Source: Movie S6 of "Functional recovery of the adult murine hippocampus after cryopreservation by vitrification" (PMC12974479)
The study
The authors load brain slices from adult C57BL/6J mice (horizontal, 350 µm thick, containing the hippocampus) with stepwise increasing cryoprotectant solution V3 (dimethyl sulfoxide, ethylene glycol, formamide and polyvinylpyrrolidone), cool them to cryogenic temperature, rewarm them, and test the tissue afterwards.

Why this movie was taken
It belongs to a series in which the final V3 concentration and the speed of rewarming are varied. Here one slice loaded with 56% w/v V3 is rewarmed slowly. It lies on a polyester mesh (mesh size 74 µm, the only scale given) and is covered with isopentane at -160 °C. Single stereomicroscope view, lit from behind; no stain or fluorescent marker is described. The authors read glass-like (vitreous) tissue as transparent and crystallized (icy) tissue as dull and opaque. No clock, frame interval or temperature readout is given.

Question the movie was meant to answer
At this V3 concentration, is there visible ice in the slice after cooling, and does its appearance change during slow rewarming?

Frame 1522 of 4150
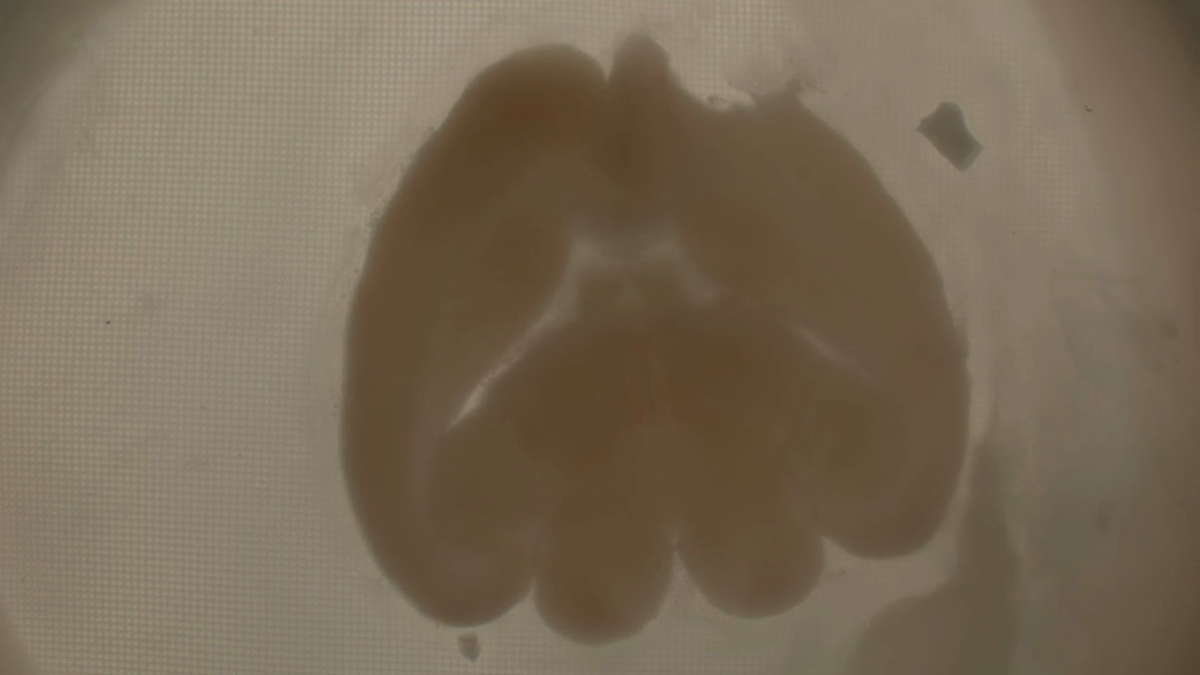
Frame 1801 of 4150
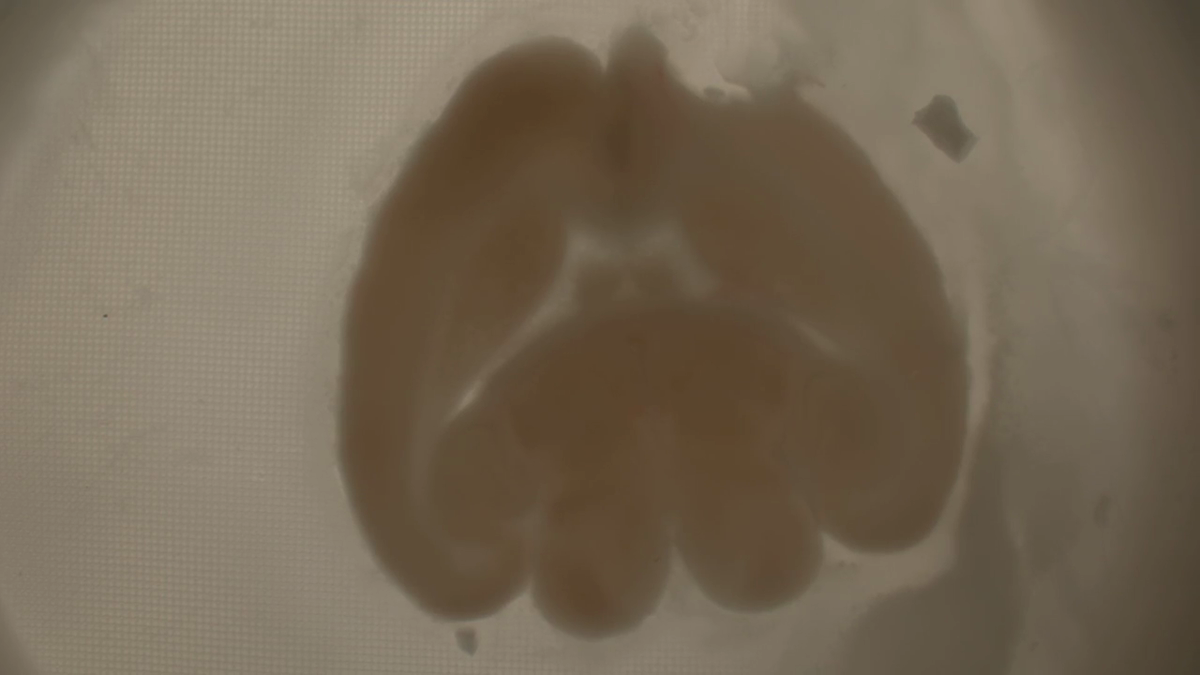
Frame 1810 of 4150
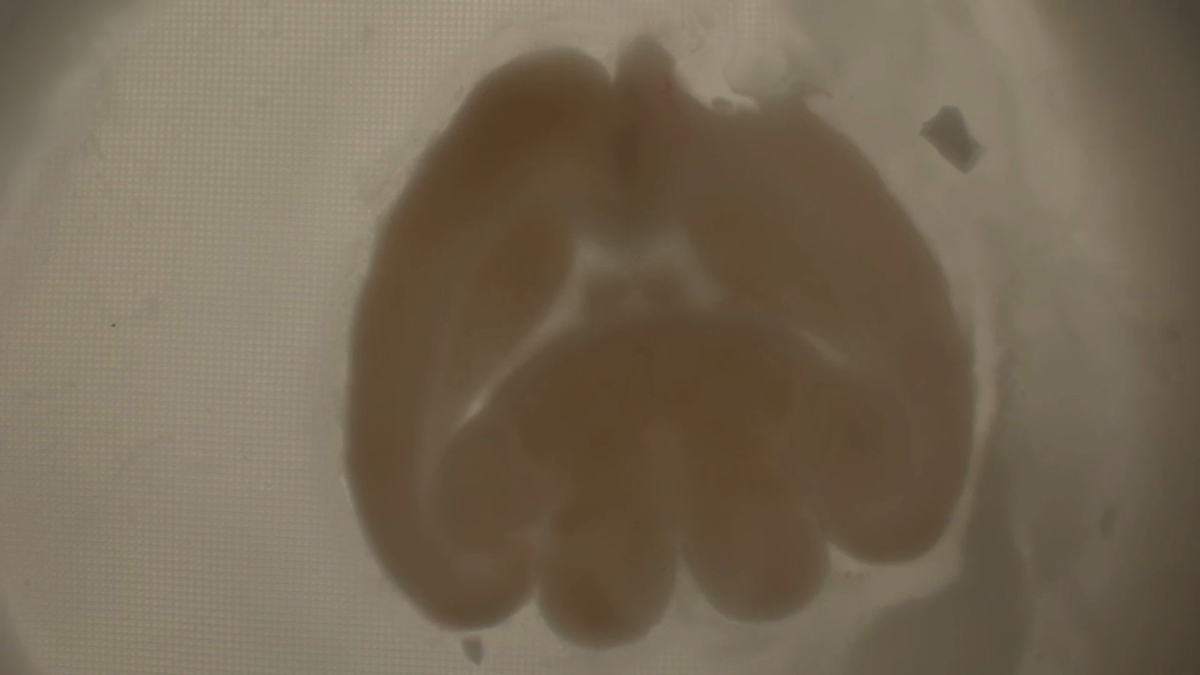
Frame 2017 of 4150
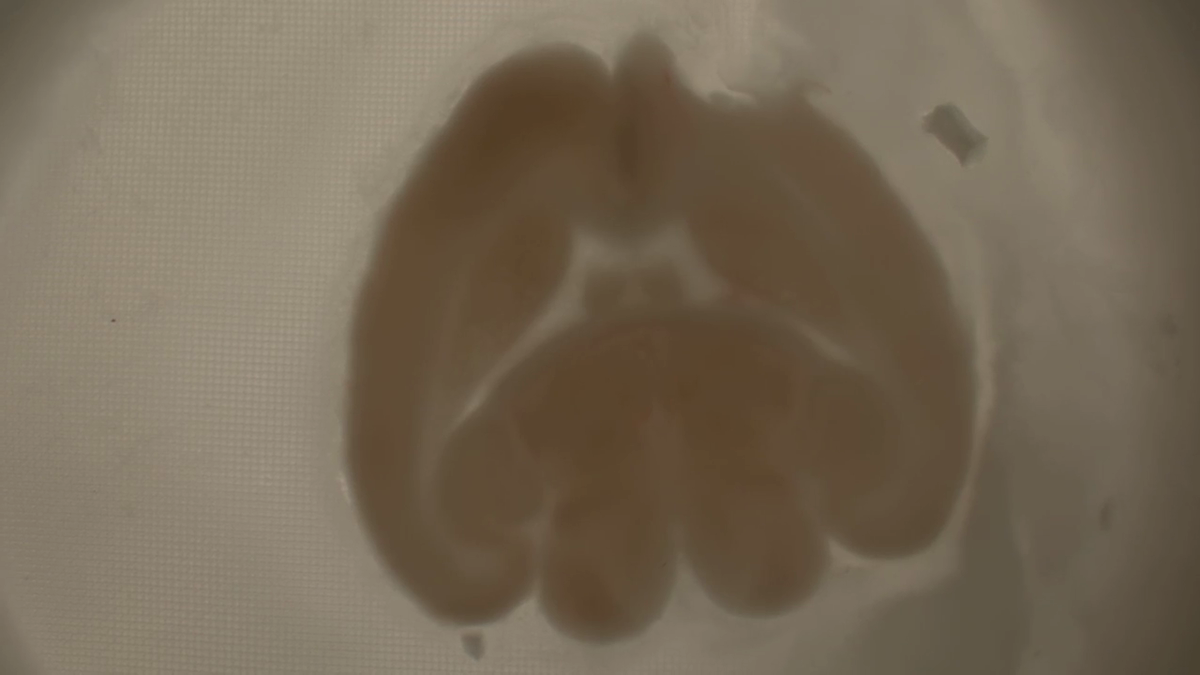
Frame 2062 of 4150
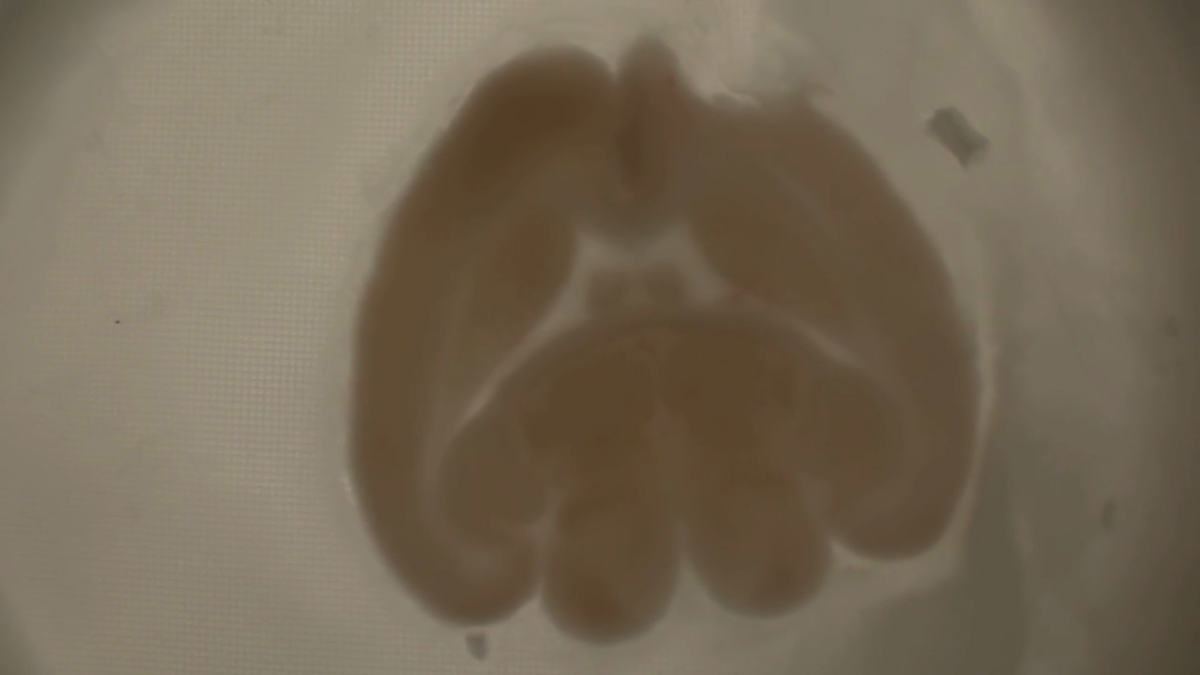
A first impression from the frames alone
Ventricular solution seems to cloud after, and clear before, the neighbouring tissue. Seen: at 1304 the adjacent cortex and striatum are already dull while mesh is still visible through part of the ventricle; it blurs by 1423. On the way back, traces of mesh return in the ventricle by about 3201-3438, whereas striatal mottling becomes clear around 3502-3557. This refines the notes, which described the two as changing together. Established: more cryoprotectant delays crystallization and lowers the melting point. Inference: the ventricular liquid may contain more V3 than the tissue, which would mean incomplete tissue loading. Comparing neighbours largely removes the side-to-side warming difference. A thinner liquid layer or lower scattering for the same ice is a serious alternative.

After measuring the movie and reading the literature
Ventricle fluid clouds late only in places
In one slowly rewarmed brain slice the fluid in one arm of the ventricle clouds later than the tissue beside it, but on the other side it clouds earlier, and since concentration was not measured and slices in this series got a final dip in stronger antifreeze, the movie does not show that the tissue was under-loaded.

What these movies cannot tell comes first: cryoprotectant concentration, film thickness and temperature were not measured, so no cause is shown.

When a glassy brain slice warms slowly, it turns to ice and dulls, then clears as the ice melts. The first reader saw the mesh stay visible through the lateral ventricle after neighbouring tissue had dulled, and return before striatal texture, and inferred a liquid richer in cryoprotectant and hence incomplete tissue loading.

In the leading (left) horn this is right. Brightness half-drop comes at frames 1324-1401, against 1247 in left striatum and 1198 in left cortex (frames). But a front sweeps left to right. Fitted in tissue alone and compared with the ventricle, 2 of 5 ventricle segments are late (+88, +36 frames) and 3 of 5 early (-14, -22, -37), with tissue scatter of 24 frames. At half-clearing, texture in the left mid horn and left striatum recovers at 3508 and 3515, and brightness differs by a median of 15 frames against a scatter of 48.

Several measurements go the other way. At 25% recovery the ventricle leads in 5 of 5 segments here and 5 of 5 in S5, though tissue scatter is 150 and 92 frames, and the ventricle finishes brightening earlier. In S5, the only other movie timed, the ventricle lags in 5 of 5 segments at 25% drop (+18 to +62, scatter 9), but clearly in only 2 of 5 at half-drop, and does not lead at half-clearing. S3 and S7 agree with the reader by eye only. The 65% slice did not cloud.

The fig. S3 legend supplies a plain reason for a richer liquid: two hours in the target solution, then a brief dip in 65% V3 (stated for S1, S5, S7, assumed for S6). A richer liquid is then expected by design and is no sign of poor loading. Yet it should delay clouding everywhere, which S6 does not show, and granules resembling cooling-phase ice already sit in the ventricle of S5 and S6.

I therefore favour, at about even odds, a shared front with thin-film and scattering differences; a patchy richer film is the main rival (about 35%). Under-loading is not supported.

The source does not time ventricle against tissue in the parts read. The nearest other paper opened, on heart valves (PMC9220912), shares the principle only. Four searches found no such timing. What remains new is a small local timing difference in two slices.

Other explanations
1. Liquid on and in the slice richer in V3 because of a brief dip in 65% w/v V3 after 2 h in the target solution (fig. S3 legend; stated for S1, S5, S7, inferred for S6): about 35% as a main contributor. For: S5 lags in 5 of 5 segments at 25% drop and early clearing leads in 10 of 10; a 65% slice did not cloud; S7 by eye. Against: 3 of 5 S6 segments lead on clouding; no half-clearing lead; granules present in the ventricle after cooling in S5 and S6, which if ice means the liquid is not uniformly better protected. A patchy film could reconcile these, untested.
2. Incomplete tissue loading (first reader): about 5%. Even a richer liquid would be expected from the dip and says nothing about a loading failure after 2 h.
3. Read-out artefact alone (focus, frost, compression): about 10%. Far background mesh contrast itself varies (1.9 to 0.8 to 3.6); but brightness fronts are smooth and the left-horn lag repeats in S5.

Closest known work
Nearest: PMC12974479 (source, opened): same movies, dependence of crystallisation on concentration, and the 65% dip. Left as new: only the local timing difference between ventricle and tissue, in two slices, cause untested. PMC9220912 (opened by keyword): heart valves loaded in a weaker formulation and cryopreserved in a stronger one, and lower cryoprotectant diffusion to the centre of thick tissue; same principle, outcome is viability, not visual timing. PMC12821208 (opened by keyword): liver slices on a cryomesh, transparent vs opaque for ice, with a diffusion model; no liquid-versus-tissue timing in passages read. PMC12474906 (opened by keyword): a layer of CPA around a liver helped vitrification; different scale.

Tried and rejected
Cumulative frame-to-frame registration drifted falsely by up to 39 px and was replaced by template alignment. Mesh legibility against tissue brightness was rejected as unlike with unlike; matched brightness and matched texture were used. The granule metric failed to separate start from end. The 25% clearing times are reported but weighted less, because brightness rises slowly and tissue scatter is 92-150 frames; they go against my reading. A check was a syntax error and a check gave a map without printed numbers; both redone in 34-36. Texture half-times in S5 tissue were too weak to use.

